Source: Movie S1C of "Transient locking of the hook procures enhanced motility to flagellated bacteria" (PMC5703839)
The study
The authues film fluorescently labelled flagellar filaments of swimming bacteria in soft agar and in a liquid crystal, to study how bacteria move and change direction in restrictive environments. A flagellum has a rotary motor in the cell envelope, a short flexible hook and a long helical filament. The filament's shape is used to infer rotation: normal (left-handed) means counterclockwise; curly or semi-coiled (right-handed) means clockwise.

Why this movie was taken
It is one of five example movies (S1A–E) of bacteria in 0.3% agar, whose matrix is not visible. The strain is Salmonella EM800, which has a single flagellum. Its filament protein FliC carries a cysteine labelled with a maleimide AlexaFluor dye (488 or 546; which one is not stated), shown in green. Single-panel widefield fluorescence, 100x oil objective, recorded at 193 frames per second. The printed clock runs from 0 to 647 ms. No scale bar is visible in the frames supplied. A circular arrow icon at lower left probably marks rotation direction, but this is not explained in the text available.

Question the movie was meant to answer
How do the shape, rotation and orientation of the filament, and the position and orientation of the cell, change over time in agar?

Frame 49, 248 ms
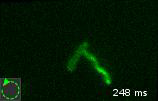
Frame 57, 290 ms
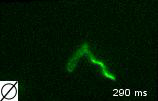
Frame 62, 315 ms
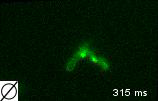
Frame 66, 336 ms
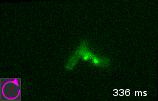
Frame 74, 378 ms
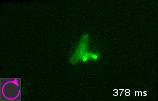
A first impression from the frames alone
Waves run backwards before the filament changes shape. Seen: the long waves almost stand still at 254–269 ms and appear to move toward the body until 290 ms, while the filament is still extended. Reach falls only at about 295–311 ms, and the clockwise icon comes at 336 ms. Inference: the motor may reverse first, with FliC staying in its normal left-handed packing for tens of milliseconds until torque passes a threshold. A clockwise-turning normal filament would pull the cell, so inferring direction from shape alone would mislabel this window. Sampling could make fast forward turning look backward, but the bends stay crisp.

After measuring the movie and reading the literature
Flagellum turns backwards once before changing shape
In one bacterium stuck in agar, and clearly in none of four others filmed, the spinning tail stalled, turned backwards by almost one full turn while still in its ordinary wave shape, and then began to collapse into another shape.

A Salmonella cell is held in soft agar with its single flagellum extended. Does the filament turn backwards before it changes shape? In this cell, yes; in four other agar movies no clear case was found. Why it does so could not be tested: motor state, handedness, cell pulling and torque are not readable here.

Early on the wave moves about half a turn per frame (about 97 Hz), so its direction is ambiguous. It then slows enough to be read as outward: 0.41 turn per frame in frames 28-43, 0.12 in frames 43-47. It nearly stands still in frames 50-53. From frame 52 to 57 (264-290 ms) the steps are -0.03, -0.13, -0.29, -0.32 and -0.12 turn, together 0.89 turn toward the body. Inner and outer stretches agree, and added noise leaves the sum at -0.89. The tip stays 37-39 px from the base while the wave moves about 16 px, so the filament rotates rather than retracts. The wavelength stays long; shortening and a bright spot at the base appear at frame 59 (300 ms).

Aliasing is the obvious trap. Read as outward motion, the steps need a jump from a stall to 130-190 Hz, faster than before, while the image becomes crisper. That is unlikely.

My best account is that the motor switched to clockwise, released the wind-up in the hook, and drove the still-normal filament backwards until conversion began at the base. The slow start and acceleration favour drive over simple recoil. Against it, the inward motion ends after less than one turn and becomes slightly outward at frames 57-59, the axis swings by about 10 degrees, and an earlier slowing recovered without reversal. Passive unwinding remains a strong rival.

S1B slows to rest with no inward wave. S1A shows at most about 0.2 turn inward, with poor fits. S1D looks static where viewed closely, and S1E cannot be read.

The source paper already gives the broad sequence: normal filament, switch, a stop attributed to hook unwinding, reorientation, then a right-handed shape. Figs 2 and 5 draw the middle stage as no rotation, and the CCW icon in S1C persists to frame 56. The backward turn is not in the text or supplement. Other papers opened have reversal followed by conversion, but not this transient in the passages read; two classic E. coli papers could not be checked.

Verdict: a real, well-measured detail in one cell that refines an accepted sequence; its cause is open.

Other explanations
1. Passive elastic unwinding of hook and filament after torque drops, with no CW drive. For: the paper invokes hook unwinding for the pause; the movement is limited to under one turn and then stops. Against: slow start, bell-shaped speed, nearly a full turn. About 32%.

2. Sampling alias of fast outward rotation. The inward steps would be +0.97, 0.87, 0.71, 0.68, 0.88 turn per frame, about 130-190 Hz, starting from a stall. That is faster than the 97 Hz earlier rate, and frames 54-58 are crisp with fitted amplitude 1.1-1.5 px against about 1.0 before, where fast rotation would blur them. About 5%.

3. Swing, tilt or sliding of a rigid filament seen in projection, including the start of the locked-hook swing. For: the axis swings about 10 degrees. Against: proximal and distal stretches give the same phase shift, and tip reach is constant while the wave moves 16 px. About 5% as the sole cause.

4. Filament already converted to curly or semi-coiled. For: wavelength and amplitude rise slightly. Against: those forms have a much shorter pitch (1.1 um against 2.2 um for curly 1); short-spaced spots appear only from frame 59. About 2%.

5. Dropped or repeated frames. Against: the clock advances evenly in the viewed frames, and no frame difference drops to near zero. Under 1%.

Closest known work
Nearest: PMC5703839 (opened; source). Same event and order: switch, pause, reorientation, shape change, with hook unwinding invoked. It says the filament stops. Left as new: a measured 0.89-turn backward rotation of the still long-waved filament during what is labelled CCW or no rotation, in one cell.

PMC8291660 (opened passages): tumble model in which a filament reverses to CW and then transforms gradually from the base, distal part still normal. Same order; no measured backward turn of a wholly normal filament.

PMC11853445 (opened passages): review; a motor switch drives left- to right-handed transition in E. coli, while Vibrio filaments stay left-handed during CW pulling. No such transient in Salmonella in the passages read.

PMC12173490 (opened passages): simulation of reversal with polymorphic change; no such transient in the passages read.

PMC7326100 (title and abstract opening only): E. coli reversal without motor switching; a different mechanism.

Turner 2000 and Darnton 2007, the likeliest places for a prior report (from memory), were not checked: the Turner title search did not return it, and the PMC id I tried for Darnton was unavailable. Novelty is therefore open.

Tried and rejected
Tip reach with a fixed threshold for frames 41-51 was contaminated by the printed clock and not used; the straightened strips show the tip near 36-39 px instead. Direction in frames 1-28 cannot be resolved because rotation is near half a turn per frame. A body-pose mask was contaminated by the icon, so pulling and counter-roll were not tested and neither is claimed. The S1A sinusoid fit was poor in its first frames. No liquid-crystal movie was opened, since at 30-40 fps they cannot resolve a 26 ms event.

